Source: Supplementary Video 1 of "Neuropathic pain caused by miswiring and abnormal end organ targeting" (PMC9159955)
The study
The authors image genetically labelled sensory fibres in the hind paw skin of living, anaesthetised mice repeatedly over months, before and after nerve injury, and test pain-related behaviour in the same animals.

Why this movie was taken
It is part of the basic description of the imaging method, in naive (untreated, uninjured) mice. Each side shows a 3D multiphoton stack of a single digit end phalanx, in skin supplied by the tibial nerve. Left: Thy1-YFP mouse, YFP in touch-sensing fibres (Aβ-LTMRs). Right: SNS-mGFP mouse, membrane GFP in pain-sensing fibres (nociceptors). Colours are false colours, not the fluorophore colours; printed labels give the session ("Basal" in the first frame; "wk12" left and "wk8" right in the last). Movie time is therefore not a continuous clock, and the view may move around the stack. Full stacks in the study cover about 854 × 854 × 500 µm; no scale bar is visible in the frames seen.

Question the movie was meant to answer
How is each fibre type arranged in the digit, and how do its pattern and brightness compare between imaging sessions weeks apart?

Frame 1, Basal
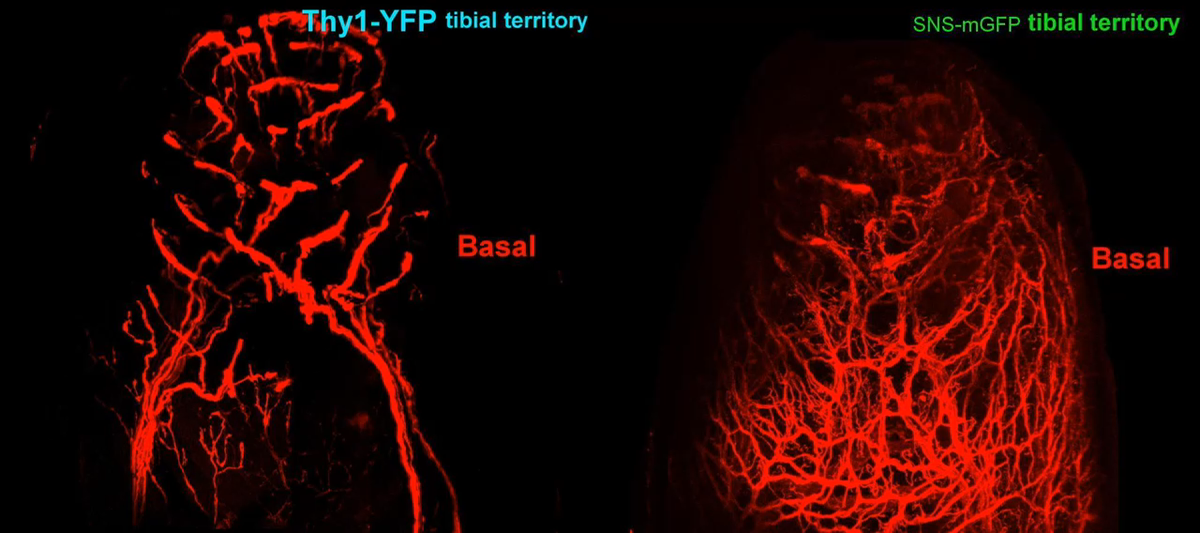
The skin of a mouse toe tip is supplied here by the tibial nerve, whose sensory axons have their cell bodies far away in the dorsal root ganglia. From other work, Aβ-LTMRs are mostly thick, myelinated, fast-conducting axons that serve specialised touch endings such as Meissner corpuscles and Merkel cell complexes. Nociceptors are mostly thin, unmyelinated or lightly myelinated, and finish as free endings in the epidermis. The experiment asks whether each arrangement persists over weeks without injury, the reference needed before cutting a nerve.

At baseline, the two populations share this territory type in very different patterns, seen in separate animals. Aβ-LTMRs travel in two compact bundles along the flanks of the digit, probably digital nerve branches, which angle toward the midline and split into short, stout branches, stacked in tiers toward the tip. Many stop bluntly, probably at or near touch end organs, though some may simply leave the imaged volume. Finer, candelabra-like arbors sit more proximally. Nociceptors instead form a dense, branching meshwork across the pad, consistent with broad coverage for detecting damage. Their signal thins and dims distally, which may reflect sparser fibres or tissue depth and curvature.

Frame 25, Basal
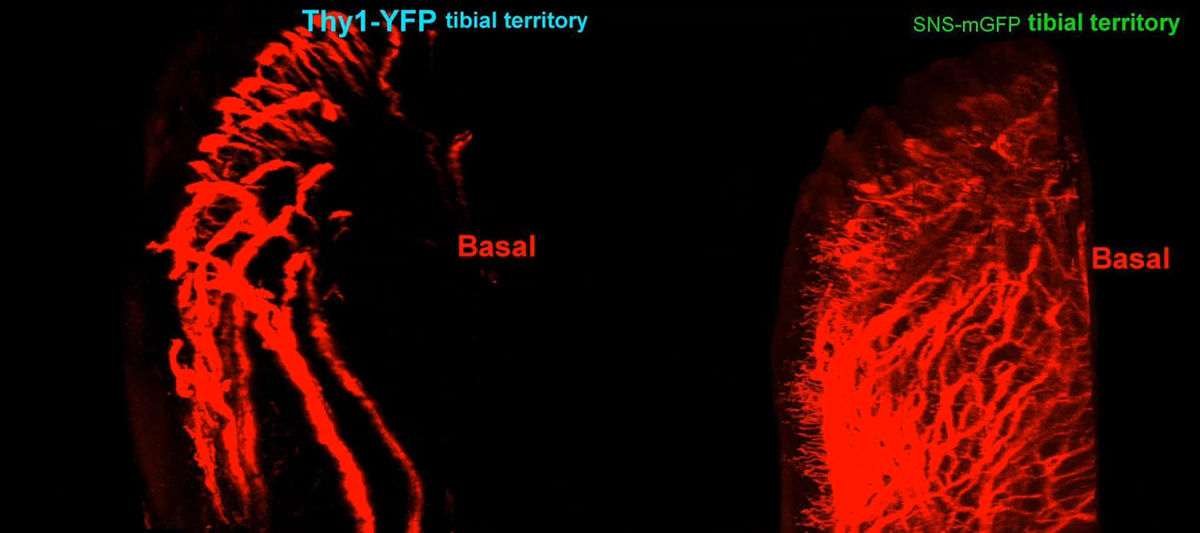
The nerve fibres themselves do not change here. The same baseline volumes turn toward side view, showing how each population is layered in depth. Nociceptors form a branching plexus, probably dermal, and send a dense fringe of fine processes outward toward the faint skin outline. This fits free endings heading into the epidermis, where they could detect damage near the surface, though the epidermal boundary is not marked. The apparent rise in density comes from overlapping fibres.

Aβ-LTMR bundles separate into strands at different depths. Toward the tip, their stout branches form a superficial row with slender, parallel processes trailing inward, so axons probably climb from deeper trunks to touch endings. Some of this streaking may be optical, since depth resolution is poorer. The earlier "blunt stops" should therefore be read cautiously: some branches continue in depth. The tip also holds more nociceptor fibres than the first view suggested, so its sparseness was partly a viewing effect.

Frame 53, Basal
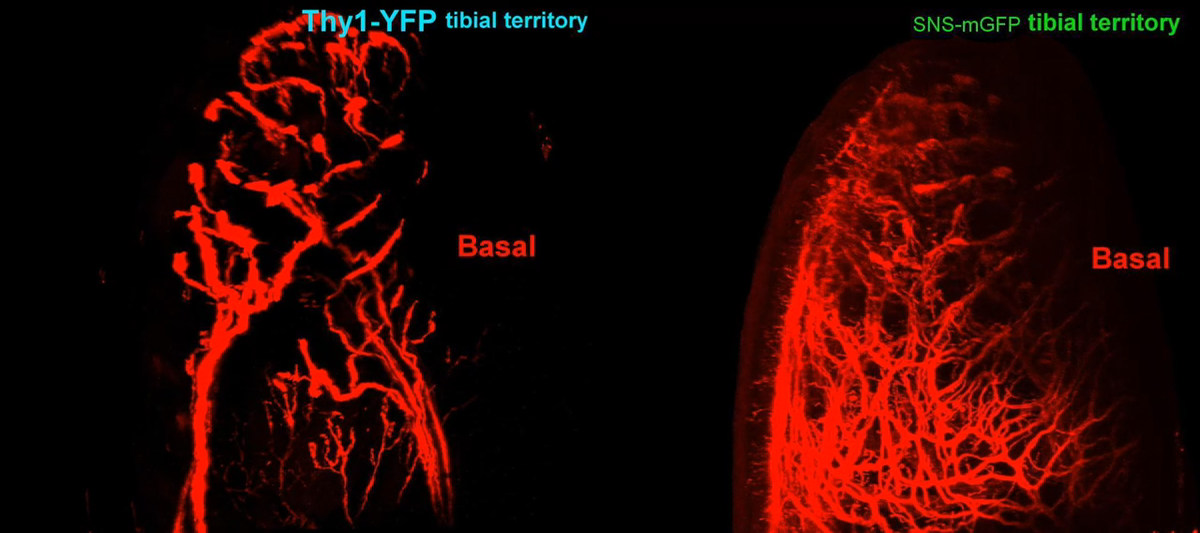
Neither fibre population changes; the same baseline volumes pass through edge-on and carry on toward the opposite face, so the two flanks exchange sides and branches that had overlapped come apart. One Aβ-LTMR trunk stays compact, then forks into a few thick limbs with knobbed ends. The trunk on the opposite flank loosens into several thinner strands, one sending a side branch across the pad that also ends in a knob. The knobs are probably axons coiling in or near touch end organs such as Meissner corpuscles, but no end-organ marker confirms this.

The fine, candelabra-like arbors lie between the trunks. In side view they sat nearer the skin, so they are probably superficial terminals fed from deeper axons. Together the trunks tile the pad with discrete touch-sensing sites.

Nociceptors instead run as crowded strands along one flank and fan across the pad, dividing repeatedly into finer branches around unlabelled gaps. Their dimmer opposite flank may partly reflect tissue curvature or viewing angle rather than sparse innervation.

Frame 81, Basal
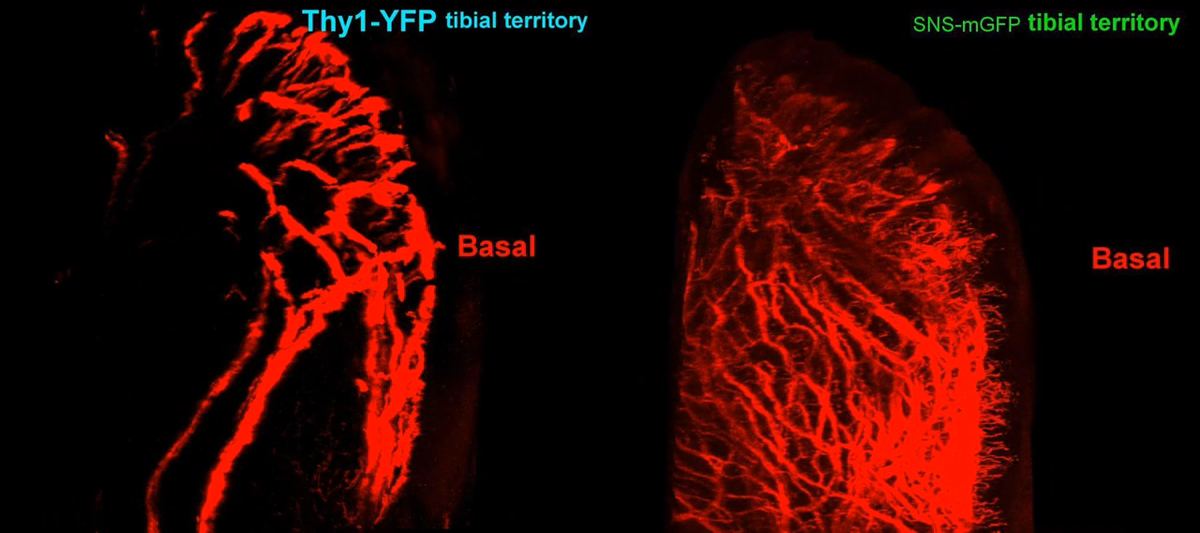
Neither population changes; the same baseline volumes pass the opposite face, where the pattern is the mirror image of the first view, and turn toward the second edge-on view. One earlier reading needs correcting. The Aβ-LTMR trunk described as compact is at least two strands: a slender one separates from the thick one proximally. Its limbs also leave in succession as it angles across the pad, not from a single fork. Probably groups of axons peel off to supply successive touch sites. The opposite trunk's knobbed side branch folds into its parent in projection, so it runs largely in depth.

Nociceptors crowd toward the opposite edge of the view, with a fringe of fine outward processes. This is the same skin-facing layer seen in the first side view, now from the other direction, rather than a second dense flank. The formerly crowded flank opens into a loose mesh, so viewing angle explains much of the apparent left-right asymmetry. The dense layer and its fringe therefore belong to the pad surface, consistent with epidermal free endings there.

Near the tip, parallel streaks appear in both populations, and Aβ-LTMR trunks look thicker from the side, so axial blur probably contributes.

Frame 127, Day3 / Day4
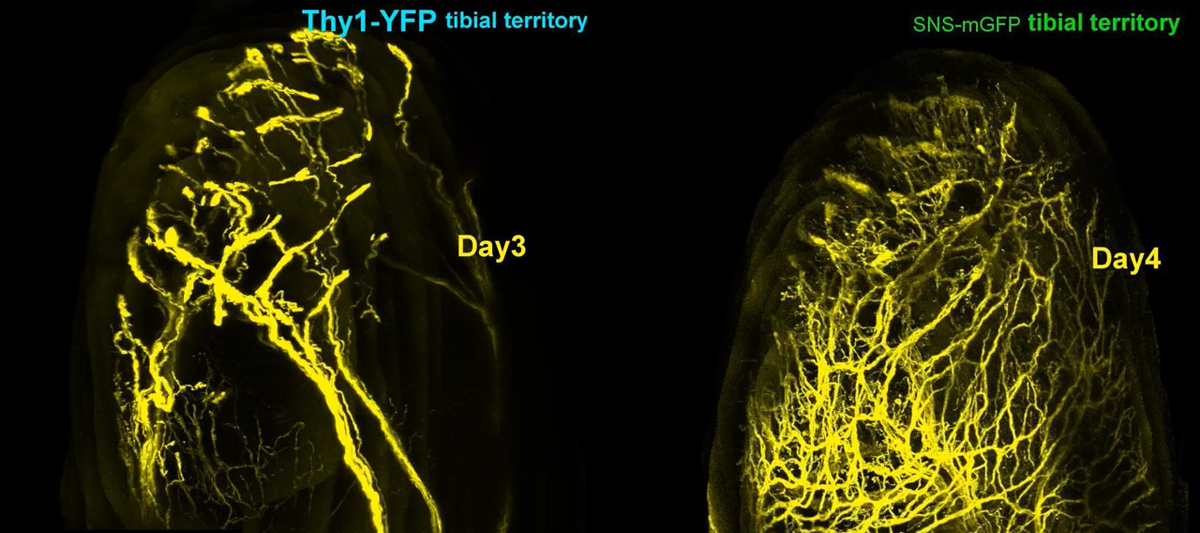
Over three to four days both fibre populations keep their main layout, as expected for uninjured nerves whose supplying axons stay put. The paired Aβ-LTMR strands still converge, slant across the pad and give off limbs in sequence, with fine arbors between the trunks and tiered branches at the tip. Thin, wavy axons can now be followed to individual tip branches, so some of the streaking earlier suspected to be blur is real supply fibres. The arbors look fainter and thinner, but that alone does not show loss.

Nociceptors keep their mesh around unlabelled gaps and their short transverse clusters near the tip. More fine processes appear distally and along the far flank, and a slender Aβ-LTMR fibre stands out beyond the pad. Because the skin background is also more visible and the angle differs, these are probably existing fibres better revealed rather than rapid sprouting. Small-scale remodelling of free endings in the renewing epidermis cannot be excluded.

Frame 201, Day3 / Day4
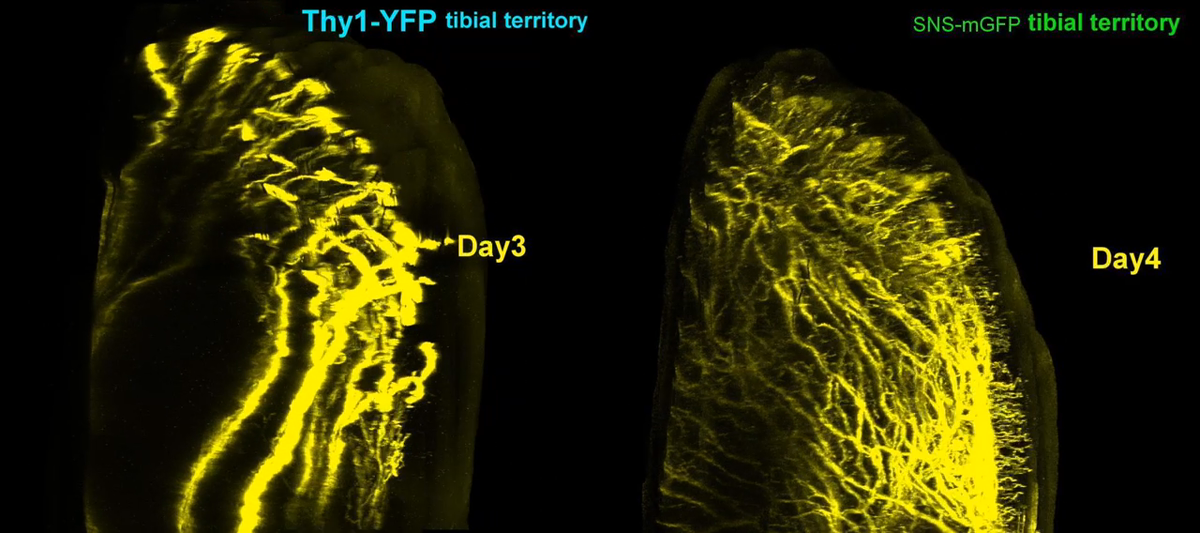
Neither population remodels here; the same Day 3 and Day 4 volumes turn edge-on and then are seen from the opposite face, so the branching order appears mirrored. The side view shows how each fibre type reaches the skin. The paired Aβ-LTMR strands run deep proximally, climb toward the pad surface as they advance, and break into stout limbs beneath it. The distal branches follow the curved skin in a shallow row. The fine arbors lie shallower than the trunks, and a hooked branch, probably the knobbed side branch seen at baseline, also rises beside them. Touch axons thus probably reach separate superficial sites from deep, shared routes.

Nociceptors crowd into a continuous layer beneath the pad, with a short fringe directed outward, consistent with epidermal free endings. This layer switches edges as the volume turns, as expected for a single pad surface seen from its two sides. Strand thickening is mostly poorer depth resolution.

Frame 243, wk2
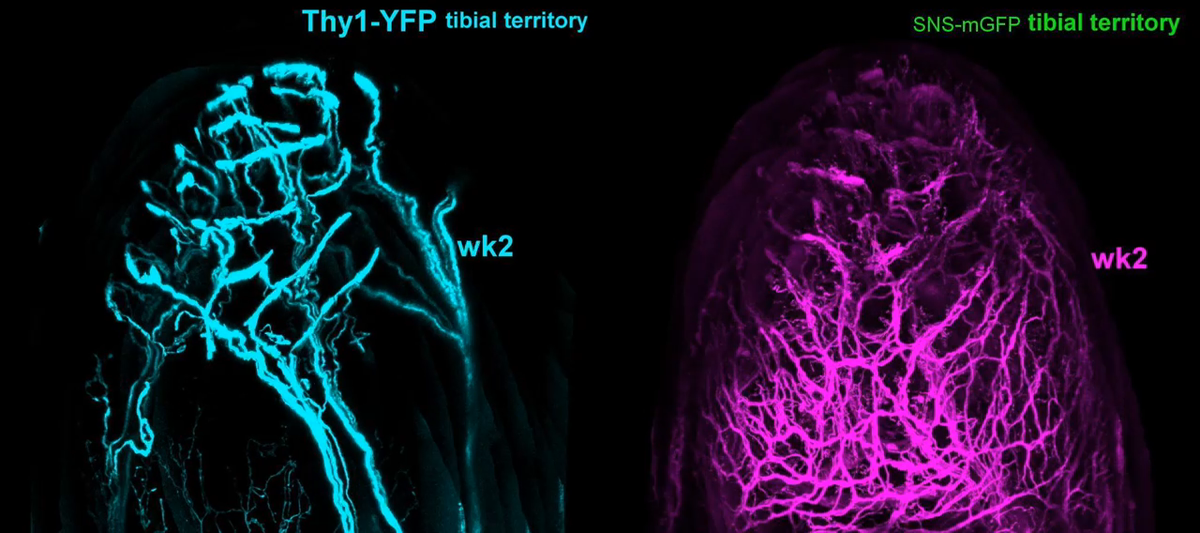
By two weeks, uninjured axons of both classes still hold their main routes, as expected if their supplying nerves persist and any turnover is confined to fine endings. Once the Day 3 volume has turned face-on, its paired Aβ-LTMR strands match those at wk2: they slant across the pad, give off stout limbs, and face a looser bundle with a hooked branch on the other flank. That hook and the limbs differ mainly in foreshortening. Thin, winding axons now clearly link the tiered tip branches. A forked strand with a side branch on the far flank is much more prominent, but the same fork was dimly present at Day 3, so it is an existing branch shown more strongly.

Nociceptors keep their mesh around unlabelled gaps and their transverse distal clusters. These clusters resemble the Aβ-LTMR tiers, and similar structures are marked as Meissner corpuscle zones in an annotated companion movie of this study, so both classes probably converge on the same touch organs. The proximal Aβ-LTMR arbors look sparser and the limbs thicker, but changed angle and display rule out inferring loss or growth.

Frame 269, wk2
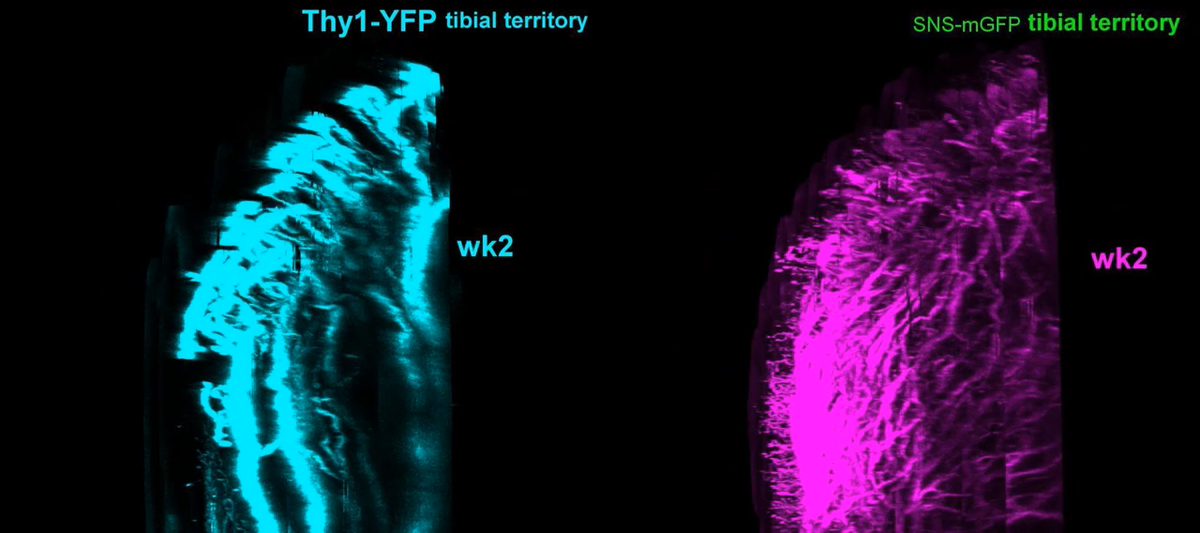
Neither population changes; the same two-week volumes turn from near face-on to edge-on, showing that the depth layering, as well as the surface pattern, resembles the earlier sessions. The paired Aβ-LTMR strands prove to run at different depths before breaking into stout limbs beneath the pad, and the tip branches again form a shallow row along the curved skin. The hooked branch and fine arbors lie outside the trunks, closer to the surface. The prominent far-flank strand instead sits near the flat, deep limit of the stack, so it probably supplies the side of the toe as the skin curves away.

Nociceptors compress into a dense layer beneath the proximal pad, with short processes directed outward, probably epidermal free endings, and a sparser mesh continuing into depth. The dense fringe appears only on the skin side. Deeper dimming may partly reflect light scattering, and strand thickening reflects axial blur rather than growth.

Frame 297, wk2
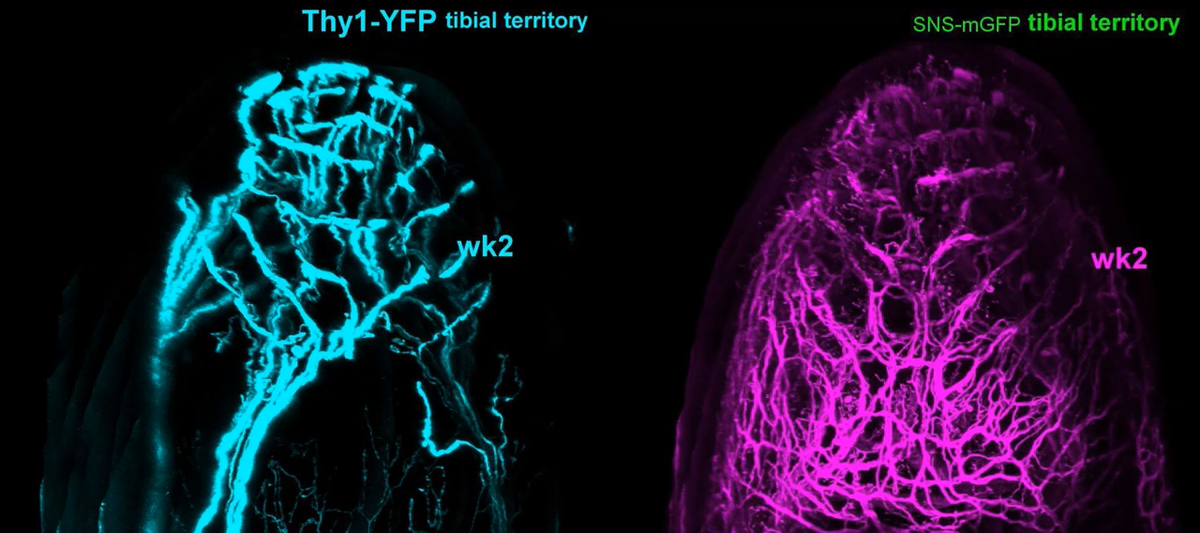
Neither population changes; the same two-week volumes turn from edge-on to the opposite face, so the flanks exchange sides. Superficial tip branches and the deep flank strand sweep past each other, confirming that they occupy different depths. The strand ends up along the flank opposite the looser bundle, forked at its distal end, with a side branch toward the pad and its upper end close to the first tip branches. The earlier idea that it supplies only the side of the toe is therefore too narrow: it may also feed the tip, although overlap does not prove a connection.

The paired Aβ-LTMR strands resolve into separate stout limbs spreading across the pad. Wavy axons run between the tiers at the tip, probably carrying touch input from rows of end organs. The fine proximal arbors are visible again, so their apparent sparseness does not indicate loss.

The dense nociceptor layer opens into a mesh around unlabelled gaps, probably a dermal plexus compressed by projection. Its outward fringe no longer stands out, as expected for processes now lying along the line of sight.

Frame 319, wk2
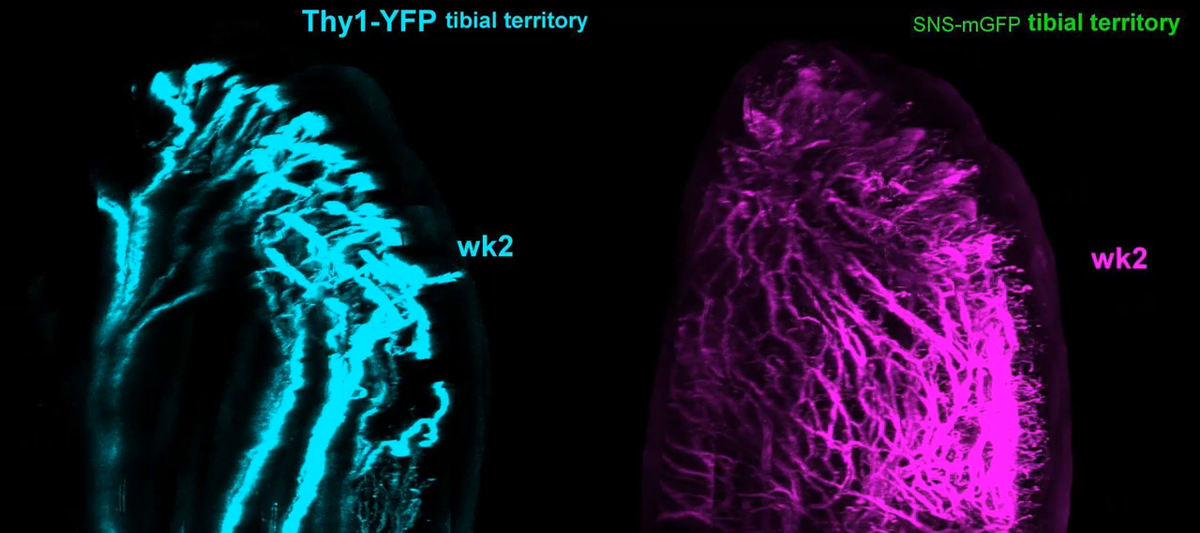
Neither population remodels; the two-week volumes turn from face-on toward edge-on, exposing the flank and clarifying how touch axons reach the tip. The deep far-flank Aβ-LTMR strand swings clear of the pad, yet one arm of its fork keeps leading into the outermost tip branch at every angle. Chance overlap would probably have broken this link, so the earlier idea that the strand also feeds the tip gains support. Its slender side branches head toward the pad and tip tiers, so neighbouring touch sites probably draw on more than one route.

The paired strands part into separate trunks, and the thicker one briefly resolves into several axon-like threads before axial blur merges them. Each trunk supplies its own limbs, consistent with axons peeling off in sequence.

Nociceptors stack into a dense layer beneath the proximal pad, with fine processes reaching outward. Longer, sparser fibres run along the flank and converge distally, where the transverse clusters now appear as sheaves directed toward the skin, probably terminal branches, somewhat exaggerated by blur.

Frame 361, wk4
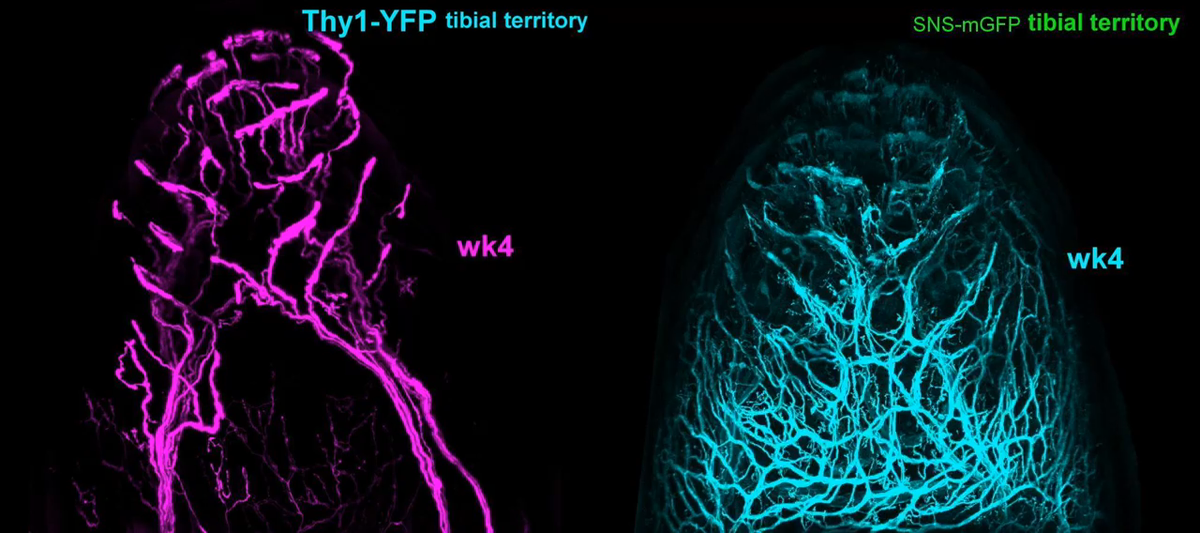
By four weeks, uninjured axons of both classes still hold their main layout, so the routes appear stable even if fine endings turn over. After the two-week volumes swing through edge-on to face-on, the four-week Aβ-LTMR pattern matches them: the paired strands slant across the pad and give off limbs in sequence, opposite the looser bundle, with fine proximal arbors and tiered tip branches in place. The strands resolve into several parallel threads, probably single axons or small groups peeling off to touch sites. The hooked branch rises from the looser bundle and meets or overlaps its other strands. Beside it, a terminal that was an open U at baseline and Day 3, with its end short of a neighbouring branch, now meets that branch as a closed loop at both two and four weeks. It may have remodelled locally, or tilt and display may have hidden the closing segment.

The deep far-flank strand fades almost to background between the two- and four-week volumes, yet the outermost tip branch persists, so a display or depth difference is likelier than degeneration.

Nociceptors keep their mesh around unlabelled gaps and their transverse distal clusters. Display, angle and sharpness probably explain their finer detail and the slimmer touch axons, and the false colours swap sides without the fibre types changing.

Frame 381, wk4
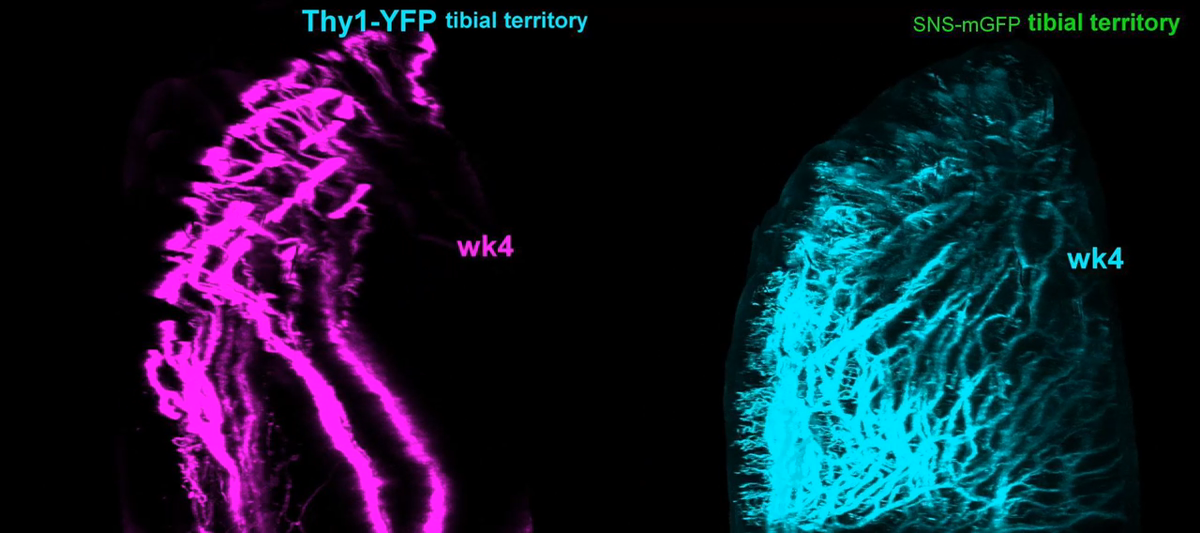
Neither population changes; the same four-week volumes turn from face-on toward edge-on, showing that the depth layering also resembles earlier sessions. The looser Aβ-LTMR bundle now splits by depth: the hooked branch and thick strands lie on the skin side, while fainter parallel axons run beneath and continue distally. Opposite, the paired strands part. The inner one gives off the stout, knob-ended limbs, while fine axons continuing from the outer, deeper one climb toward an isolated flank limb. Each route therefore probably mixes axons bound for nearby and more distal touch sites. The far-flank strand shows very faintly on the deep side, below the outermost tip branch, with the fork and side branch it had at two weeks, so it has dimmed in this stack rather than disappeared.

Nociceptors again form a dense layer beneath the pad with a short, skin-facing fringe, probably epidermal free endings, while sparser flank fibres arch distally. The tip clusters again tilt outward as sheaves. Strand thickening is axial blur, not growth.

